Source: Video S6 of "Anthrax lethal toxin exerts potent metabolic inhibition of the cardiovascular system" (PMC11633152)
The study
The authors isolate primary heart muscle cells (cardiomyocytes) and endothelial cells from mice, expose them to anthrax lethal toxin, and ask how the toxin affects these cells. The toxin is protective antigen, which delivers cargo into cells, plus lethal factor, a protease that cleaves MAP kinase kinases.

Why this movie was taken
It is one of three recordings (Videos S4 to S6) of toxin-treated cardiomyocytes; Videos S1 to S3 show untreated cells. Cells came from newborn mice, beat spontaneously in culture, and were treated for 24 h with 1 µg/mL of each toxin component. No fluorescent marker is mentioned; the image is grey. It is a single view, apparently a tablet screen recording of a microscope app ("ECHO Pro" appears on screen); the blurring, buttons and control panel at the start and end belong to the tablet, not the sample. Frame interval, magnification and scale are not given, and no clock is visible in the frames supplied.

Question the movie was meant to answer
Do the cells contract after toxin treatment, and if so, how often and with what rhythm?

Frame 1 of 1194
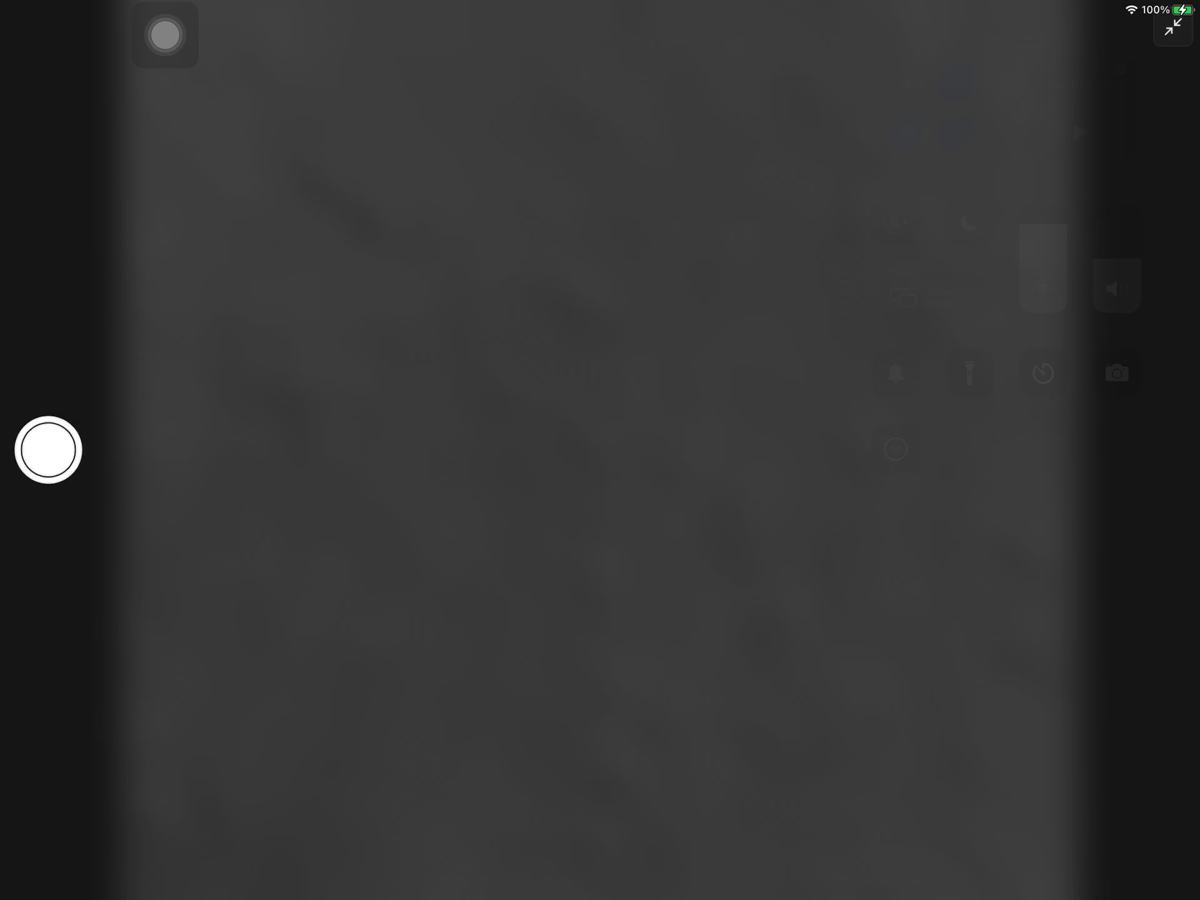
Neonatal mouse cardiomyocytes in culture generate their own rhythm. In such cells, spontaneous depolarisation opens L-type calcium channels, the entering calcium releases more from the sarcoplasmic reticulum through ryanodine receptors, and calcium binding to troponin lets myosin pull on actin; SERCA and the sodium-calcium exchanger then clear the calcium and the cell relaxes. Gap junctions between touching cells pass the depolarisation on, so a connected patch can beat as one, while poorly coupled cells keep separate rhythms.

These cells have had 24 h with lethal toxin. From other work, protective antigen binds its receptors (CMG2 or TEM8), is cut, assembles into a pore and carries lethal factor from endosomes into the cytosol, where it cleaves MAP kinase kinases and so shuts down ERK, p38 and JNK signalling. The test is whether the beat survives this. Since MAP kinases are not part of the beat-by-beat machinery, any effect would probably be indirect, through calcium handling, junctions, energy supply or survival.

The cells' present state cannot yet be read: the tablet's overlay blurs the culture to vague shading, leaving no cell outlines, so neither viability nor contraction can be judged. Beating will have to show as repeated shortening and relaxation in later frames.

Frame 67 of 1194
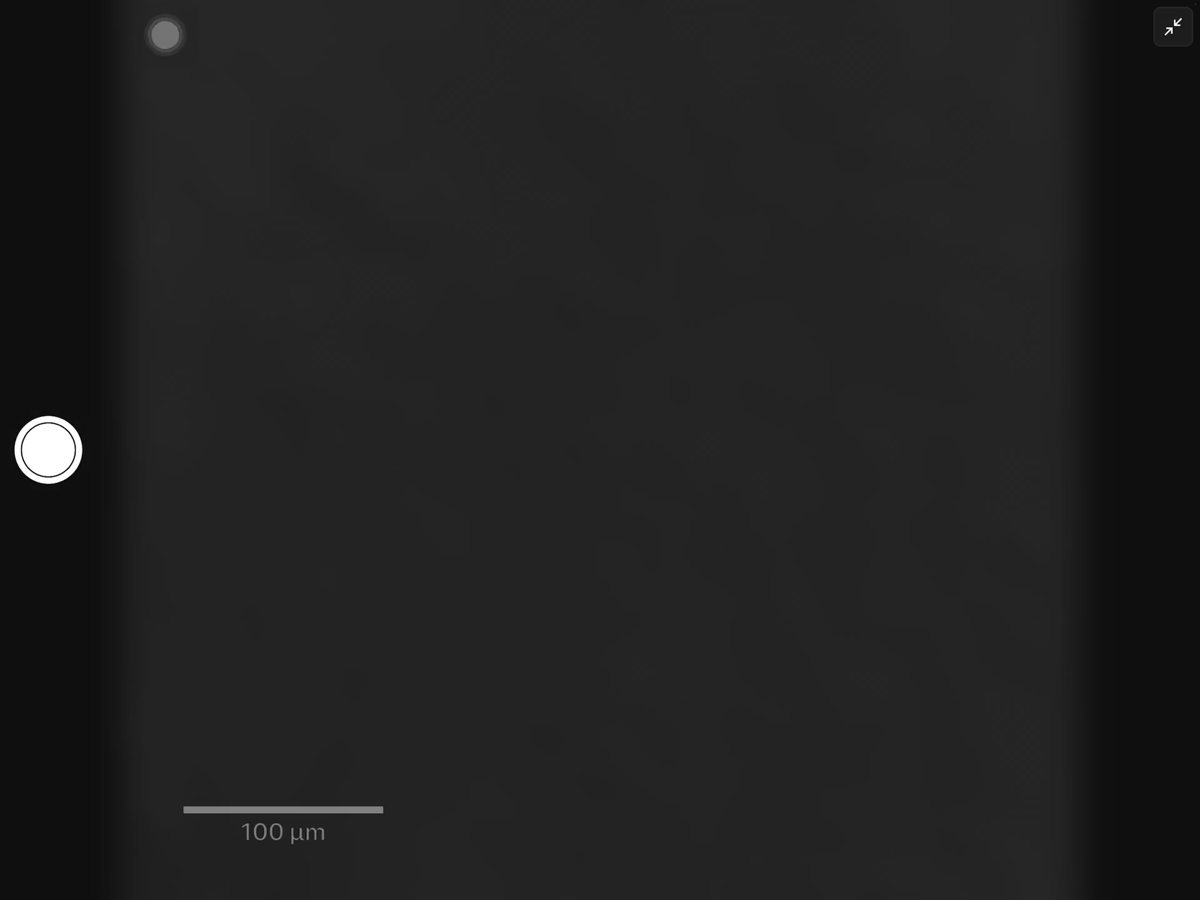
The cardiomyocytes still give no readable sign of beating or arrest. Their vague shading keeps its place through most of the interval and then dims evenly, including outside the culture, so this is the tablet's display changing and not cells dying or detaching.

The 100 µm scale bar now appearing helps set expectations: the view spans roughly half a millimetre, enough for many neonatal cardiomyocytes, which are typically a few tens of micrometres across when spread. If such a cell shortens by about a tenth, its edge moves only a few micrometres, a displacement this blur would hide. The steady shading therefore does not show that the toxin has stopped the cells. A field this wide should later show whether neighbours shorten together, as intact gap-junction coupling would allow, or at separate times.

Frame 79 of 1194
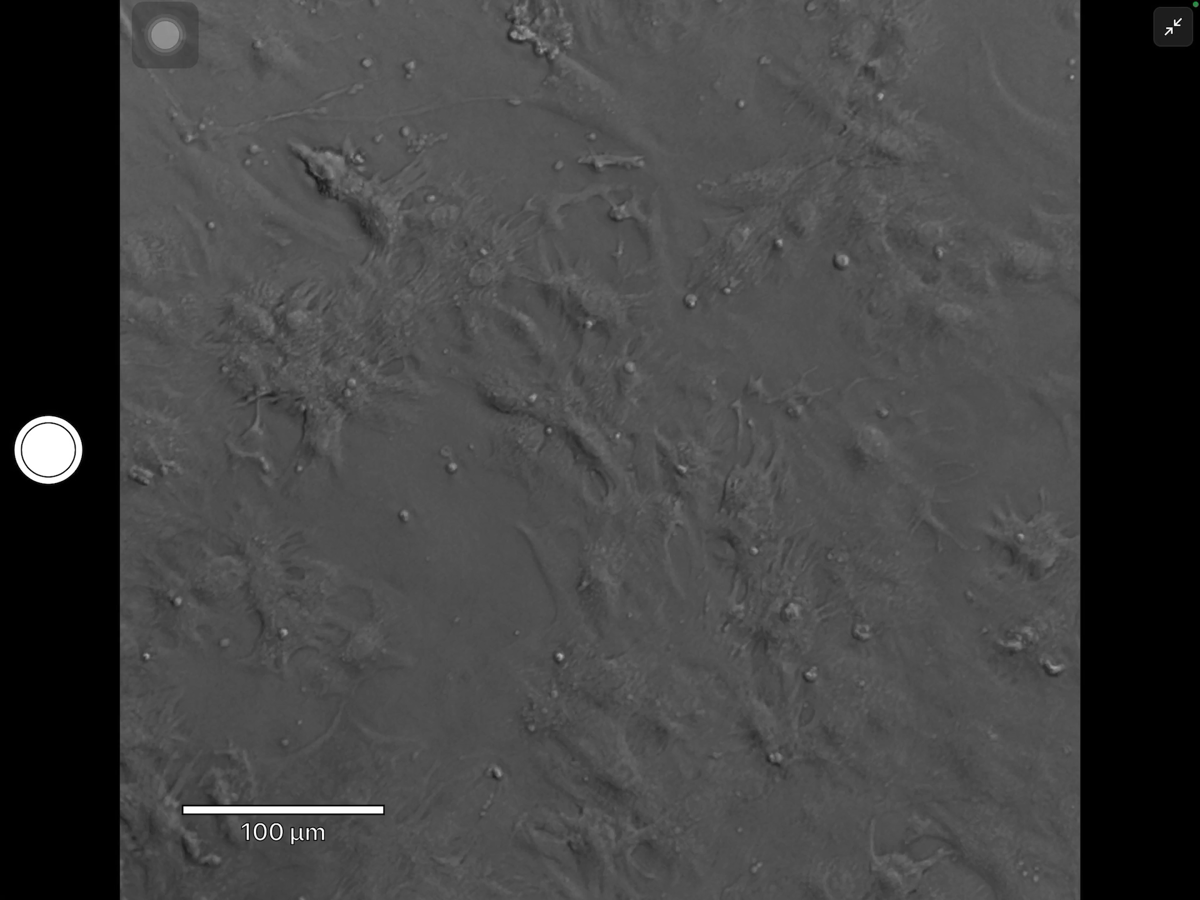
Many of the cardiomyocytes have stayed attached and spread through 24 h of toxin. Now that the culture is resolved, groups of cells a few tens of micrometres across grip the dish with tapering extensions. Their surfaces carry fine parallel ridges, probably bundles of actin or myofibrils under tension, though unlabelled relief contrast cannot separate these from membrane folds. Among them lie thicker clumps and scattered round bodies of about 5 µm, too small for intact cardiomyocytes and probably fragments of dead cells. Isolation from newborn hearts also leaves such debris, so it cannot be blamed on the toxin without the untreated cultures.

The groups are separated by smooth, flat areas, either bare dish or very thin cells such as fibroblasts. This patchiness matters for rhythm: cells touching within a group could share current through gap junctions, while separate groups might beat independently. With only one clear view, attachment is established but contraction is not.

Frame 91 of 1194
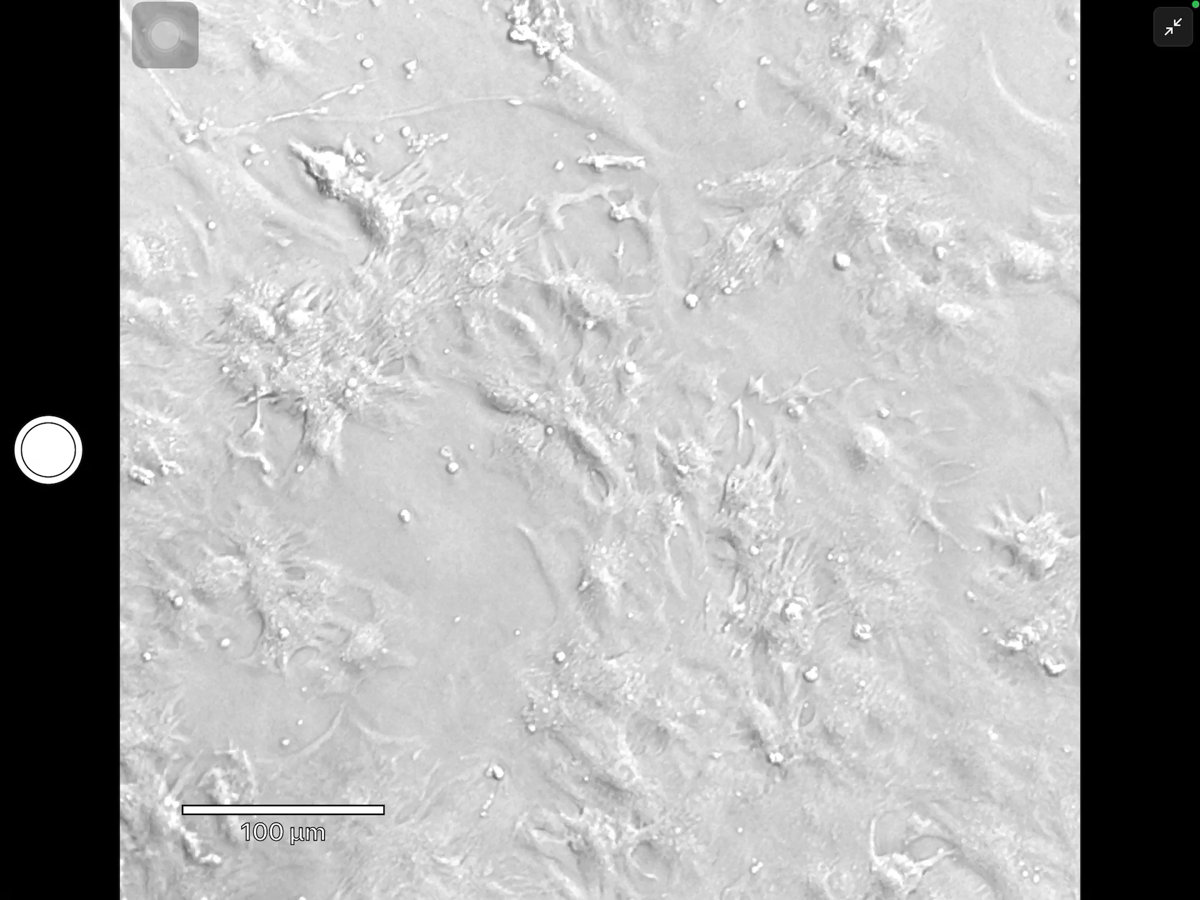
The cardiomyocytes show no detectable beat in this interval. Their tapering extensions, the ridges across the larger groups and the small round bodies resting on them hold the same positions before and after, and a shortening of a few micrometres should now be visible. The flash to white and back is the camera's exposure resetting, not a calcium or contraction signal, and it hides the cells briefly, so a quick twitch could have been missed. The interval may also be shorter than one pause between beats, since the frame interval is unknown. Cells resting between action potentials and cells arrested by toxin would look alike here.

The clearer relief brings out smooth oval swellings about 15 µm across in some spread cells, probably the nuclear region. Faint curved edges cross parts of the flat areas, which favours very thin spread cells there, perhaps fibroblasts, over entirely bare dish. In other cardiac cultures fibroblasts can couple weakly to cardiomyocytes, so these groups may not be fully isolated electrically.

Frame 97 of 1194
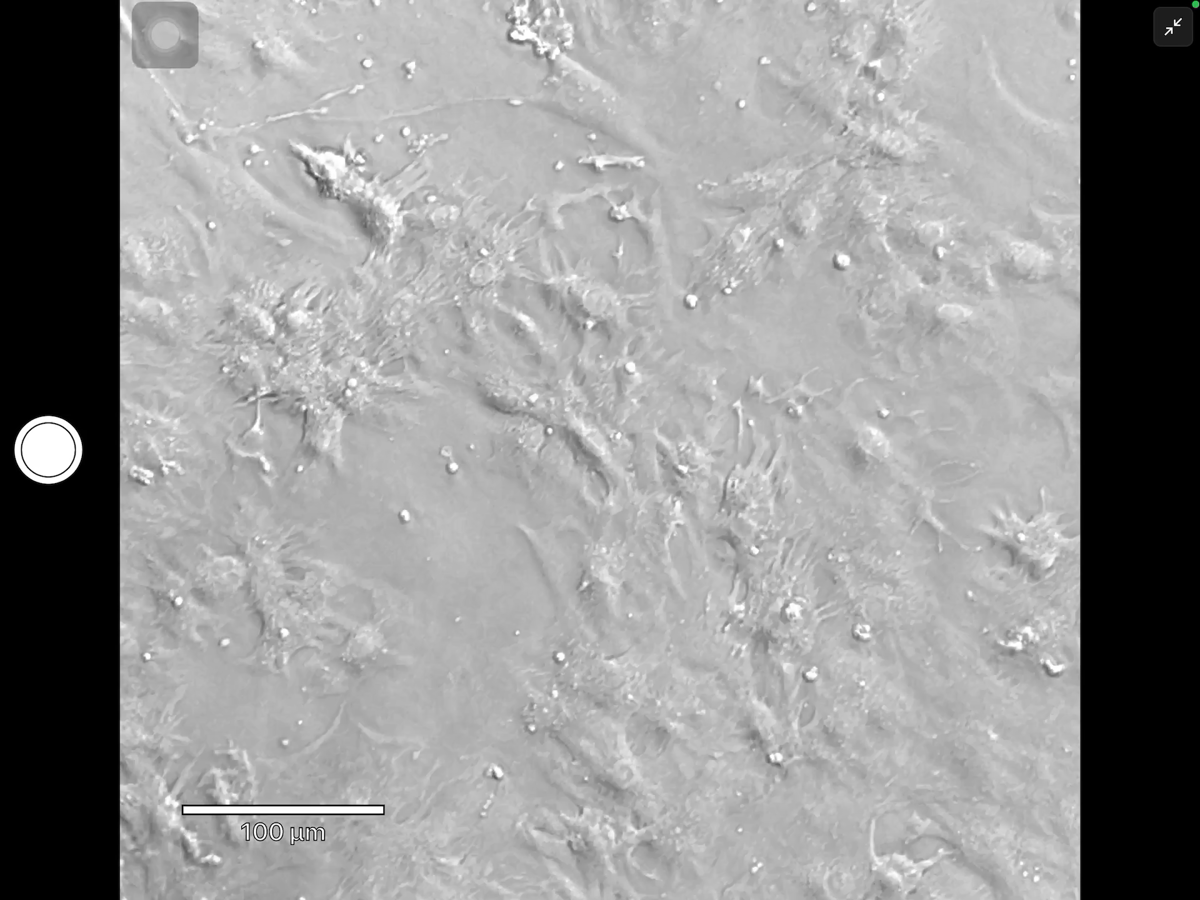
The cardiomyocytes still do not visibly shorten. The spiky cell group and the thin branched processes beside it keep the same spacing, and no ridge bunches up and relaxes. The whole field dims evenly as the exposure settles, so this does not report calcium or tension. Unlike the previous interval, no white-out hides the cells, which makes a missed twitch less likely here.

The evidence for arrest is still weak. If the recording runs at a usual video rate, six frames last only a fraction of a second. In other cultures, neonatal cardiomyocytes often pause for about a second or longer between beats, while the pacemaking cells slowly depolarise toward threshold. These cells could simply be in that pause. The unchanged outlines argue only against a contraction or rapid detachment in this brief window, and give a resting position against which later shortening can be judged.

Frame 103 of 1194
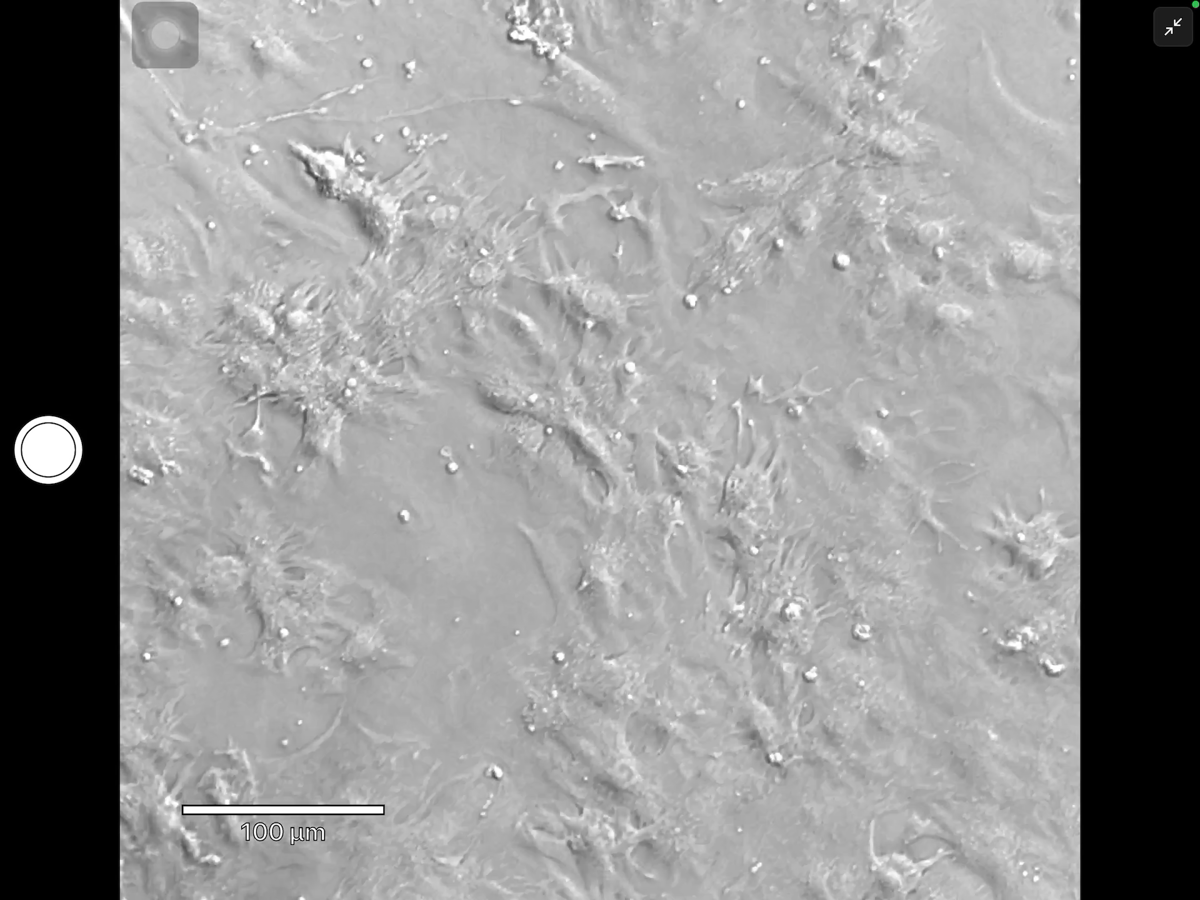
The cardiomyocytes show no shared beat, but a few cells stir on their own. Part of the large ridged group shifts by about half a micrometre as the interval ends, with smaller movements in the thick elongated cell nearby and in the flat sheet across the open area, while their neighbours stay still. Such small, separate movements suit weak local contractions, probably from calcium released inside single cells without an action potential spreading to the rest. Exposure is still settling, so they are only just above what that could produce.

The cells are also still spread. In other work, cardiomyocytes that lose calcium control or run out of ATP often go into sustained contracture, shortening and rounding up. The broad, anchored outlines argue against that happening widely here, though the few thick, compact clumps could include such cells. Absence of a shared beat fits a pause between action potentials or failed pacemaking, and this brief stretch cannot separate them.

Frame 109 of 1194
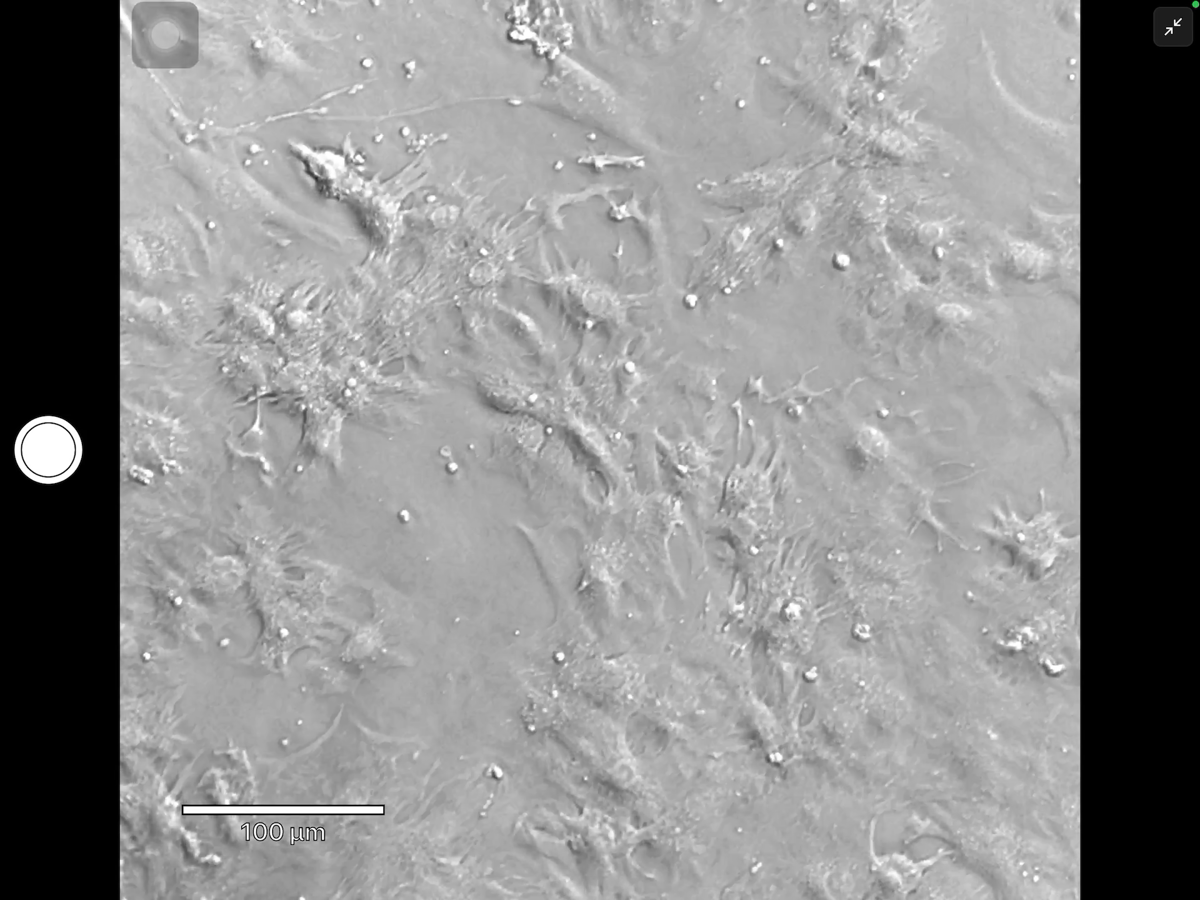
One cell in the flat sheet with several nuclear swellings now contracts by itself: its surface is drawn about 1.2 µm sideways within a few frames and starts to relax, while the rest of the sheet stays put. A cell at the edge of the view, beyond the large ridged group, is also displaced by about half a micrometre, and part of the ridged group is still finishing a small shift. At least some cells therefore keep working myofilaments and can raise calcium after 24 h of toxin.

The movements are separate in place and timing, and neighbours only a cell's length away do not follow. That is unlike a conducted action potential, which would make coupled cells shorten together. Calcium escaping from the sarcoplasmic reticulum of single cells is a likely source, although an action potential confined to a poorly coupled cell would look the same without a calcium or voltage dye.

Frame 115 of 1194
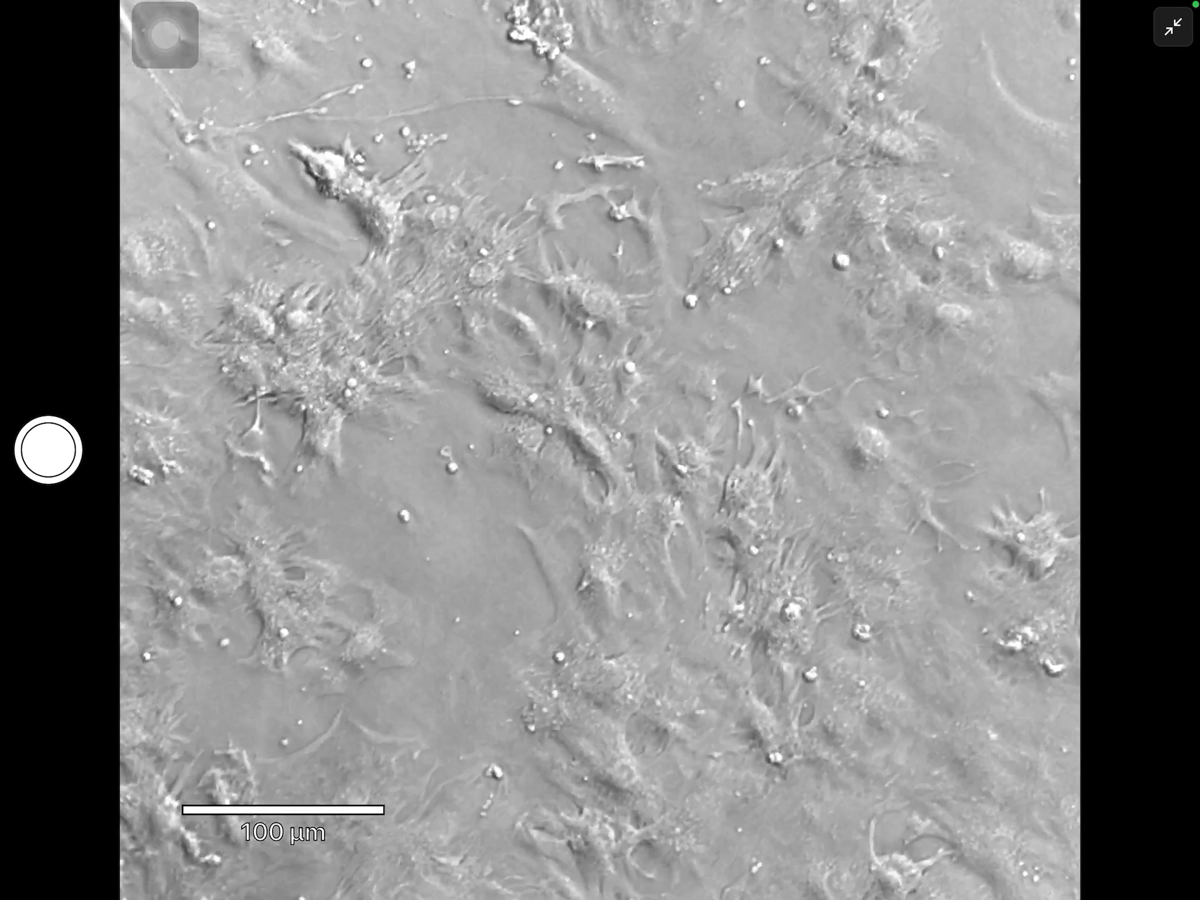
The cell that contracted in the flat sheet now relaxes toward its resting place, and the cell at the edge of the view stays slightly displaced. Most groups are still: in the flat, spread group below the large ridged one, the openings between cell extensions keep their size and outline, so that group is not contracting or being stretched.

A quick pull followed by a slower return is what calcium release and then its removal by SERCA and the sodium-calcium exchanger would produce, and it distinguishes a twitch from retraction or detachment. The activity remains confined to single cells, with no shared beat across the field. Either no pacemaker is reaching threshold, or its excitation is not spreading; without the untreated cultures neither can be credited to the toxin.

